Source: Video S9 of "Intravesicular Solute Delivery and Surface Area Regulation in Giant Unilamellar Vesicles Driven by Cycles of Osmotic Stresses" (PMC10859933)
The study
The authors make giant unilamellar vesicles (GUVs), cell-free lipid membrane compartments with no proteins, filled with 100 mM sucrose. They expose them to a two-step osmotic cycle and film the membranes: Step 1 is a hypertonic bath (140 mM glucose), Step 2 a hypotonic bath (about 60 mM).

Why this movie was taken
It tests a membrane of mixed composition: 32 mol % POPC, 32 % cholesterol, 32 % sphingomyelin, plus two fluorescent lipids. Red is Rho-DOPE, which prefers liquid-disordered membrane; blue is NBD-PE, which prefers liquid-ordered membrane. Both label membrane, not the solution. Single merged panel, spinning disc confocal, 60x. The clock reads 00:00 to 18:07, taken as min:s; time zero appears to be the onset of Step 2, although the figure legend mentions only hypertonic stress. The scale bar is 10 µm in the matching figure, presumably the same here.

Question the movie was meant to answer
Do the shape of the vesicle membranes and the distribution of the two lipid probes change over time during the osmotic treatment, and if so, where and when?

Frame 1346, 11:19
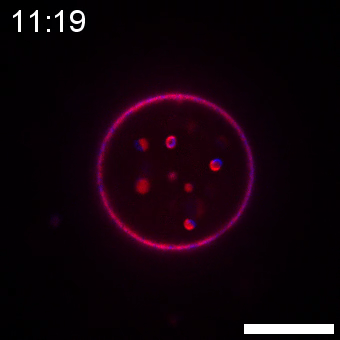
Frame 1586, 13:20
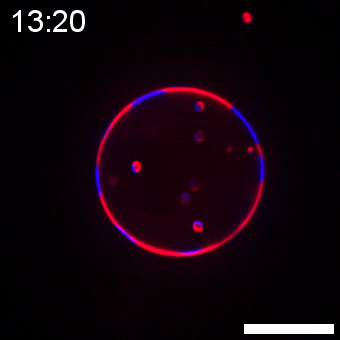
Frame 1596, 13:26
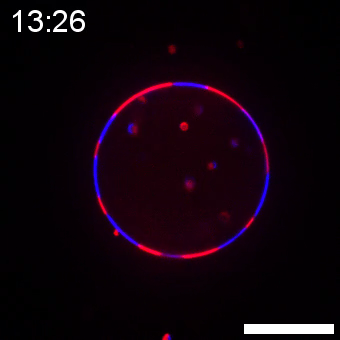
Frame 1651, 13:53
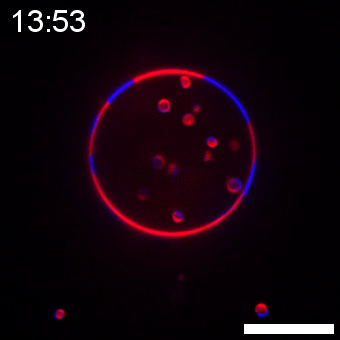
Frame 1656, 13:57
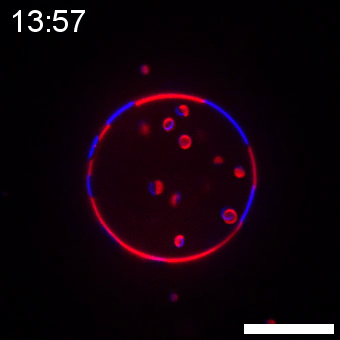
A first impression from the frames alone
The large membrane demixes late and around its whole visible rim, without measurable swelling. Seen: the rim is smooth at 10:51, finely speckled around its circumference at 11:19-11:23, and patterned in sharp domains by 11:53. Its equatorial diameter stays near 19 µm. Onset on all sides fits a phase boundary crossed by the whole membrane better than growth from one nucleus. In established work, hypotonic tension can promote separation. Inference: either tension rises through swell-leak cycles too small or brief to notice, or oxidised lipid builds up to a threshold. The legend mentions only hypertonic stress. If that is the true condition, the lack of visible slack or shrinkage is equally unexplained and tension becomes an unlikely trigger.

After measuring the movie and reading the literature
Membrane bubble burst once, then demixed late
In the one vesicle filmed, a protein-free membrane separated into patches all round its visible rim about 11 minutes in, as the authors report; but it had also swollen and, once clearly, burst and resealed while its rim was still uniform, so whether tension or light set the timing remains open.

The tests that would settle the cause are missing: there is no isotonic vesicle under the same light, no dark Step 2 control and no second ternary Step 2 film. What follows is one vesicle.

Seen: the membrane demixes late, around its whole visible rim. Red/blue anticorrelation emerges in 12 of 12 sectors between 667 and 692 s, starting while focus is nearly fixed, and about 19 small arc pairs coarsen to about 5. This suits a membrane crossing a phase boundary everywhere better than spread from one site, though only one optical section is visible at a time. The paper reports the event at 600-700 s and shows it in Fig. 3a.

The rest of the claim needs correcting. The diameter is about 38 um, since the movie bar is 20 um. And the vesicle does change size. At 253-255 s its radius falls 2.4 % in both channels, with unchanged blue sharpness, while small vesicles appear outside its left rim. This is one clear burst. The size comparison is imperfect: red sharpness changed slightly, lumen counts did not clearly fall, and the same test flagged a 0.7 px fall at 651 s that reversed and a 1.7 px fall at 71-75 s. A second drop at 414-425 s is therefore only probable, and a third at 1023-1031 s is not used. A slow refill from 431 to 641 s is visible at sharp focus.

So at least once the mother reached its lysis limit without domains, then demixed later at no larger radius. In the group's earlier study, domains appear on swelling and vanish at bursts. Tension alone looks insufficient here, but onset does fall on a swollen plateau, so sustained tension remains a serious rival at about 40 %.

Video S7 offers a partial comparison. The same mixture after Step 1 only shows a smooth rim at first; after a bleaching pulse red domains grow and persist to 631 s. The hypotonic bath is thus not required in that film. But contrast had begun to rise slightly during defocus before the pulse, the light was intense, and in S9 red intensity did not fall before onset. A light-driven shift is my best guess at about 45 %, with oxidation purely inferred.

The legend puzzle is settled: text and SI state Step 1 then Step 2. I found no radius trace or burst time for this movie in what I read; Figs S6, S8 and S9 were read as legends only. What is left as new is the order, burst first and lasting demixing later, in one vesicle.

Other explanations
1. Hypotonic tension as the main cause (authors' reading), about 40 %. For: Step 2 condition, swelling, burst, onset near maximal radius, prior work by the same group including light controls (passage only partly read). Against: uniform rim at the burst at 253 s; demixing in Step 1-only S7. Survives if tension must be held for minutes, or if bud resorption changed area or composition.
2. Composition change through resorbed buds, about 10 %. For: buds demix first. Against: not measured; no step in time matches onset.
3. Cooling, about 5 %. No imaging temperature found in the Methods.
4. Imaging artefact, under 2 %. Channel offset on motion gives local or positive correlation; demixed rim is strongly anticorrelated at fixed focus.
5. One nucleus: disfavoured by 12 of 12 sectors within 25 s, but only one optical section was seen at a time.

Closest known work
PMC4197780 (Oglecka 2014, eLife; opened, passages read): nearest result. Same: POPC:SM:Ch 1:1:1, hypotonic bath, swell-burst, domain appearance and coarsening, daughter expulsion, and a mother that can swell tense while still uniform beside a daughter vesicle. It also says extra experiments were done against light effects. Different: there domains appear in the swollen state and disperse at bursts; here 1 clear burst precedes any mother domain and demixing then lasts to the end of the film. What is left as new is only this order of events in one vesicle.
PMC10859933 (source, opened): reports the late demixing itself.
Ayuyan and Cohen 2006 (PMC1557570; could not be opened): cited in Oglecka for light oxidising lipids; a lead only.
PMC10058475: seen in search, not opened.

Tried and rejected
Raw radius as a size measure (refocusing dominates). Linear focus correction across runs (slopes -2 to -6 px per px, too variable). Raw angular contrast as a demixing index (uneven rim and channel offset raise it; anticorrelation used). Earlier I dismissed the 651-653 s fall as rim widening; the blue width was in fact unchanged, so I now count it as error of the test. The 1023-1031 s fall is dropped as evidence for the same reason. Searches for an open light-oxidation paper gave no direct match.

